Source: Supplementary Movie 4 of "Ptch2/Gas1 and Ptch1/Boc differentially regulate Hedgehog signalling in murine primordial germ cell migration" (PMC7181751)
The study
The authors ask whether and how Hedgehog signalling acts on primordial germ cells (PGCs), the precursors of eggs and sperm, at the stage when they travel from the hindgut towards the genital ridges. They film PGCs in cultured transverse slices of E10.5 mouse embryos with drugs that activate or block the pathway, and track individual cells.

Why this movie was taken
It is one of four slice-culture movies (solvent DMF, the agonist purmorphamine, the antagonist cyclopamine, and tomatidine). This one has 40 µM tomatidine, a compound structurally similar to cyclopamine used as its inactive control. The embryo is Stella-GFP, so PGCs are green; the grey image appears to be transmitted light showing the tissue. Single panel, confocal z-stacks (11–13 µm sections through 185–230 µm) taken every 15 min for about 10 h; 40 frames. No clock, scale bar or structure labels are visible in the frames supplied.

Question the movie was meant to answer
How do the green cells move in the slice over time in tomatidine (speed, distance, direction), and do the tissue and the number of visible green cells change?

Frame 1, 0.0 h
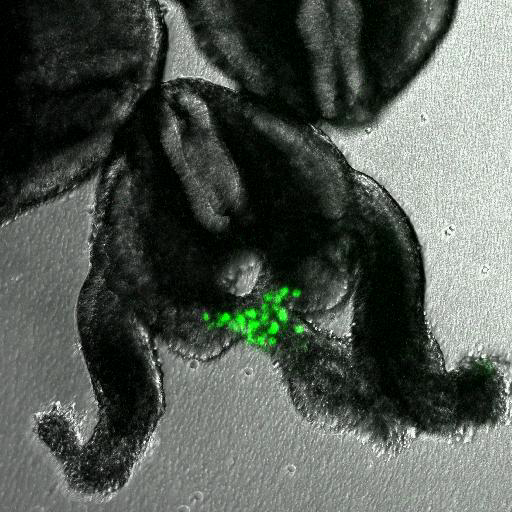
This E10.5 slice keeps primordial germ cells (PGCs) in the tissue they normally cross: out of the hindgut, up through the dorsal mesentery, then sideways into the paired genital ridges, where the gonads form. PGCs are motile cells, and other work shows that surrounding somatic cells support and guide them with KIT ligand and CXCL12. Hedgehog ligands could add a cue, and the study tests this through Smoothened, the transducer that cyclopamine inhibits. Tomatidine resembles cyclopamine but is used here as its inactive control, so this slice should show migration with Hedgehog signalling intact.

The slit-like neural tube marks dorsal, and the rounded opening ventral to it is probably the dorsal aorta. Bulges on either side are probably the urogenital ridges, the body walls flank them, and the flap hanging ventrally is probably mesentery with gut. Roughly 30 Stella-GFP-positive PGCs lie mostly at the midline beneath the aorta, near the mesentery root, so most appear to have left the gut already. A few extend toward one ridge and others lie beside the opposite one, suggesting that lateral dispersal has begun, though one frame cannot show direction. Faint signal at a cut body-wall tip is more likely autofluorescence than PGCs.

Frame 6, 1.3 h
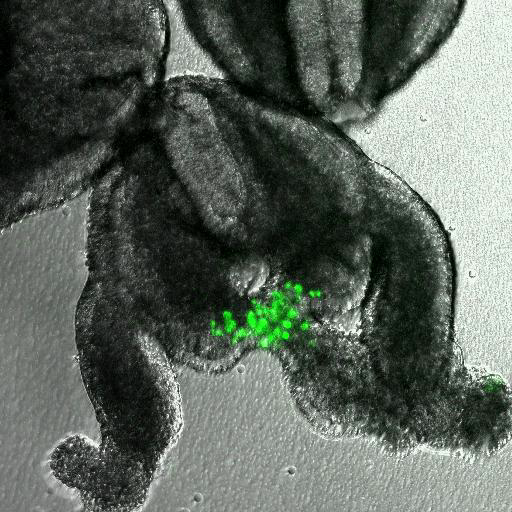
The slice is settling and spreading in culture, and the PGCs are carried with it while making small movements of their own. The tissue transmits more light and the body wall bows outward, so the slice is probably flattening. The aortic opening and the neural tube lumen become less distinct, and the ragged cut ends round up, probably as tissue tension relaxes and surface cells begin to cover the cut faces.

Most PGCs shift the same way as the aorta, so much of their displacement is tissue drift rather than migration. The leading PGC beside one ridge moves about one cell diameter farther from the aorta, elongating on the way, but the ridge moves outward too, so active advance is uncertain. It ends as two adjoining spots, which could be a division or a second cell coming into view. PGCs on the opposite side rearrange without clear lateral progress. No obvious loss of PGCs is seen; the group remains concentrated at the midline.

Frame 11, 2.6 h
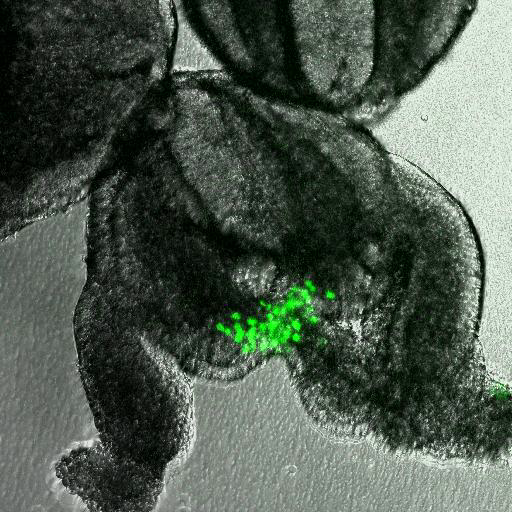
The slice keeps flattening and spreading, and the PGCs still show more jostling than net migration. On the side of the leading PGC, the body wall bulges outward and the cleft between it and the ridge loses its crisp edge, probably because the spreading tissues press together, though a focus change could contribute. The neighbouring slice spreads too, so this is probably a general response to culture.

The PGCs nearest this ridge move away from the aorta, drawing that end of the cluster into a slanting band. Their displacement lies between the small shift of the aorta and the larger shift of the body wall, as expected if stretching tissue carries them, so active crawling is unproven. The leading pair stays separate for most of the interval, then merges into one spot, which favours two cells touching or overlapping in depth over a recent division. PGCs opposite change shape and neighbours but mostly follow the aorta. Their number shows no clear fall, although crowding prevents an exact count.

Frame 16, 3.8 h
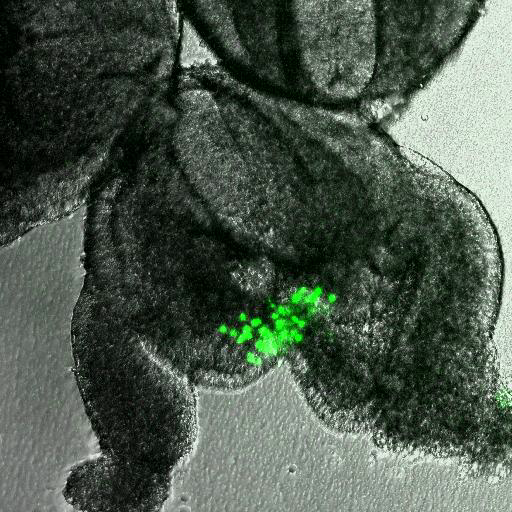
The leading PGC now stalls while the ridge beside it keeps spreading outward. It shifts only a fraction of a cell diameter and gains almost nothing on the aorta, which is also nearly still, whereas tissue within the ridge moves outward by about one diameter. The PGC therefore slips back relative to its surroundings, so outward crawling is not supported here. It may be held by neighbours or matrix, or may lie at a depth that stretches less.

The cell behind it roughly halves the gap between their edges, mostly in the first half hour. That follower moves outward about as far as the ridge tissue does, so drift bringing it up to a stalled leader explains the closing as well as crawling or cell-cell attraction would.

The cells behind them gather into a compact lateral group, and gaps open among the midline PGCs. Two ventral PGCs separate from the main group and move toward the coelomic surface, but that surface and the tissue around them shift the same way, so this is probably largely tissue drift. On the opposite side, PGCs change spacing without advancing into the ridge. No clear loss of PGCs is visible, and movement in this inactive-control slice remains local and weakly directed.

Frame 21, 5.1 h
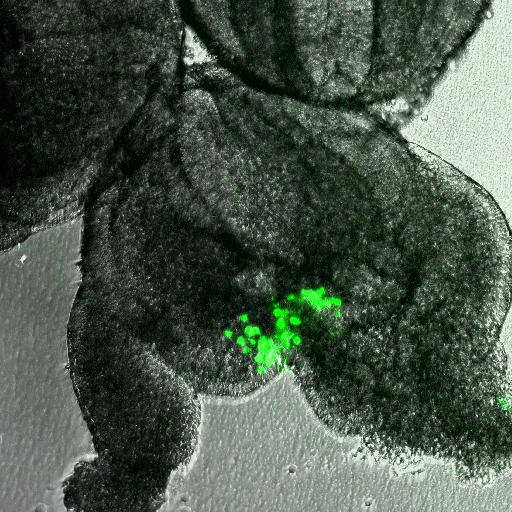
The PGCs are sorting into loose subgroups rather than advancing together. Beside the more spread ridge, a PGC on the ventral side of the follower group slides into the space behind the leading PGC and touches it by about 4.6 h, while the dorsal follower comes no closer. The leading PGC then lengthens away from the midline by less than one cell diameter, a little more than the aorta or ridge tissue moves. One cell closing a gap while its neighbour does not suggests short-range crawling or adhesion, although a cell coming up from depth could look the same. This is local movement, not a directed march into the ridge. A faint patch just ventral to the leading PGC becomes clearer and may be deeper PGCs shifting into view.

Near the mesentery root, the two PGCs that had separated ventrally end up against the main group, so their departure was not sustained. The ventral PGCs lie near the coelomic notch, which itself shifts ventrally, suggesting tissue drift. Gaps widen between the midline PGCs and those on the opposite side, which move with the surrounding tissue without lateral progress. The body wall keeps spreading outward, and internal tissue borders blur further. PGC number shows no clear change, though overlap hides individuals.

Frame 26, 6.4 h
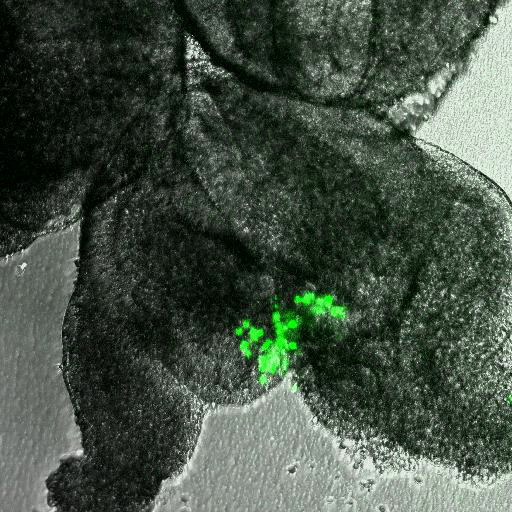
The PGCs keep rearranging locally, but the group still does not advance into the ridges. Beside the more spread ridge, the compact lateral group loosens into a short chain. Its dorsal straggler joins the rear of the chain, while the leading PGC moves ventrally and only slightly outward, gaining nothing on the aorta. Cells that had just closed up now spread apart again, so their contacts are probably transient, although stretching tissue could also string them out.

On the opposite side, the outermost PGC moves toward the midline slightly more than the aorta does, and its neighbours draw closer. This is clustering rather than entry into that ridge. A small pale spot at the coelomic edge beside the notch is bright mainly in transmitted light, with much weaker GFP-like signal than the PGCs, so it is more likely a refractile edge or debris than a PGC. The ventral PGCs descend about as far as the notch does, again as drift would produce.

The body wall continues to spread, its ventral margin fraying into loose cells, and the neural tube outline fades. PGC number shows no clear fall.

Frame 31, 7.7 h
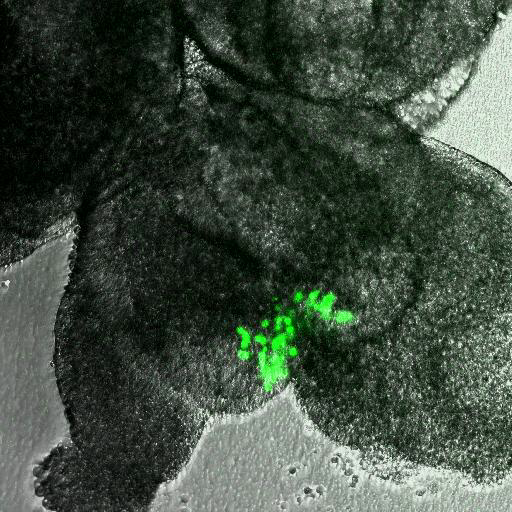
The leading PGC beside the more spread ridge now behaves most like a migrating cell. From about 7 h it lengthens away from the midline, its front advancing roughly one cell diameter while the rear of its chain stays almost still. This probably reflects polarised protrusion or crawling, though tissue stretch or an overlapping cell could also lengthen its outline. The curved border lateral to it, probably the cleft between ridge and body wall, is now clearer and shifts outward less than the PGC's front does, as does the tissue between them, so drift alone is a weaker explanation.

On the opposite side, the inner PGC separates toward the midline while the outer cells line up and shift ventrally, without advancing into that ridge. The ventral cluster moves with the coelomic notch, consistent with tissue drift.

More rounded cells lie loose near the fraying body wall, but PGC number shows no clear fall: the area of GFP signal is held.

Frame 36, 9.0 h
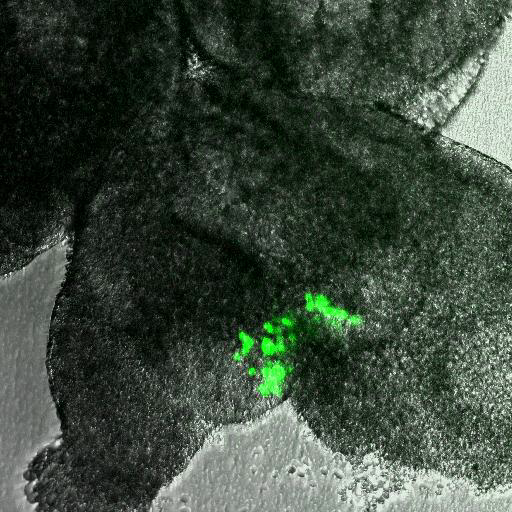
The PGCs beside the more spread ridge now advance as a short chain. Rear and front both move about one cell diameter away from the midline, so the chain keeps almost the same length; the rear moves mostly after about 8 h. Gaps within the chain close into a nearly continuous band. Tissue just lateral to the chain shifts less than half as far, and the ventral midline PGCs barely move sideways, so drift alone is unlikely. Crawling by PGCs in contact with one another probably contributes, although tissue on the chain's dorsal side may move farther and uneven stretch remains possible.

At the midline, the ventral PGCs compact and a gap opens between them and the group above, while one small cell separates toward the opposite side. There, the lower PGC shifts slightly outward, too little to count as ridge entry. The coelomic notch moves ventrally farther than the ventral cluster, so they no longer simply move together.

The ridge border fades and more loose cells collect along the body wall. Fewer separate PGCs are distinguishable, but the total area of GFP signal is almost unchanged, so merging rather than loss is the likelier reason.

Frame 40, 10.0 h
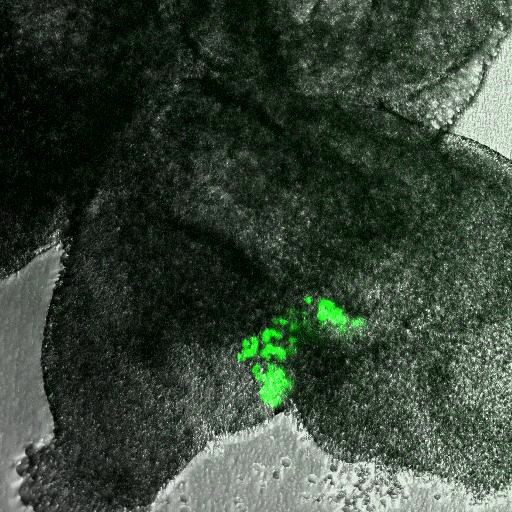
The PGCs beside the more spread ridge compact, and their chain breaks at both ends. From about 9.2 h a small trailing cell separates and stays almost in place, while the cells ahead of it draw away from the midline into a dense group. The leading PGC barely advances; its signal is weaker than that of the group and a gap opens behind it, perhaps because it sits deeper. This is probably cell-cell adhesion or short-range crawling rather than renewed migration into the ridge, although overlap in depth could exaggerate the clustering.

The ventral cluster lengthens toward the coelomic notch, its ventral edge roughly keeping pace with the notch while its dorsal edge stays put. This revives tissue stretch as an explanation, though crawling is possible. The small cell that had separated now touches this cluster again. Opposite, PGCs rearrange and shift slightly toward the midline, reversing the earlier outward step.

The body wall keeps spreading, and the last bright gap near the neural tube closes or blurs. PGCs persist without clear loss. Over 10 h they remain motile, but mostly locally; tomatidine's inactivity can be judged only against the other treatments.

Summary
PGCs reach the future gonads by crawling through dorsal mesentery and body-wall tissue. In other work, somatic KIT ligand supports their survival and motility [PMC3188585], and CXCL12 from the gonadal ridge guides the last step [PMC12409985]. Tomatidine serves here as the inactive control, so Hedgehog signalling should be intact, although the movie does not measure it.

At 0 h about 30 Stella-GFP PGCs lay mostly beneath the presumed aorta. By 2.6 h the slice had flattened and spread, carrying PGCs outward beside one ridge. From 2.6 to 3.8 h the leading PGC stalled while the ridge moved on past it; by about 4.6 h another PGC had closed up behind it, which suggests local crawling or adhesion. The single midline mass separated into looser subgroups. After about 7 h the leading cell lengthened, and then its whole chain advanced by about one cell diameter, more than the tissue lateral to it: the best candidate for active migration. By 10.0 h there was a compact lateral group, a middle group and a ventral cluster near the coelomic notch. Most movement was therefore local rearrangement on top of tissue spreading.

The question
Partly answered. PGCs stay motile for 10 h in tomatidine, but most of their net displacement is drift. The leading lateral PGC ends roughly eight cell diameters from its start, half of that by 2.6 h. Up to 5.1 h its outward shift of nearly five diameters lies between those of the aorta (one to two) and the ridge (about six), as in stretching tissue; only after about 6.4 h does it gain roughly one diameter on the ridge. Ventral PGCs shift toward the coelomic notch, and opposite PGCs toward the midline, about as far as the tissue around them. True speed is unresolved without a scale and full 3D tracks, and the aorta is lost as a reference after about 6.5 h. The tissue spreads, blurs and sheds loose cells. Fewer separate PGCs are distinguishable late on, but GFP area holds steady after 2.6 h, which argues against loss. The solvent and cyclopamine slices spread too, so spreading is not specific to tomatidine. In solvent the PGC band roughly doubles in width along both ridges, against about 1.3-fold in tomatidine and in cyclopamine; with one slice each and different starting geometry, this neither proves nor disproves tomatidine's inactivity.

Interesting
First, PGCs shift outward beside one ridge but inward on the other (0.0–10.0 h). The asymmetry is mostly mechanical: on the opposite side the ridge tissue itself moves about as far in the same direction as its PGCs, so they do not clearly leave it. The cyclopamine slice shows a similar split into a lateral group and a notch group. A smaller guidance difference remains possible. Tracking labelled somatic nuclei alongside PGCs, in several slices, would separate these.

Second, scattered PGCs gather into dense groups, especially between 7.7 and 10.0 h. PGCs in untreated E11.0 slices also slow and coalesce, and added KIT ligand reverses this; PGCs express E-cadherin, and blocking it spreads them into adjacent tissue [PMC3188585]. Overlap in depth could mimic clustering, and the cyclopamine slice clusters as well, so this need not depend on Hedgehog. My confidence is moderate. Membrane-labelled PGCs in 3D, with and without E-cadherin-blocking antibody, would test it.

Third, the ventral PGCs persist rather than clearly disappearing. In embryos, PGCs left in the midline die by apoptosis as KIT ligand declines there from E10.5 [PMC3188585]. These cells may not be stranded, however: they end beside the coelomic notch, probably near the medial edge of a ridge, where the gonad forms. Otherwise survival could mean retained support or that death comes later; stable GFP might also outlast early commitment to die. My confidence is low. A live caspase reporter, longer filming, and KIT ligand and ridge-marker staining would help.

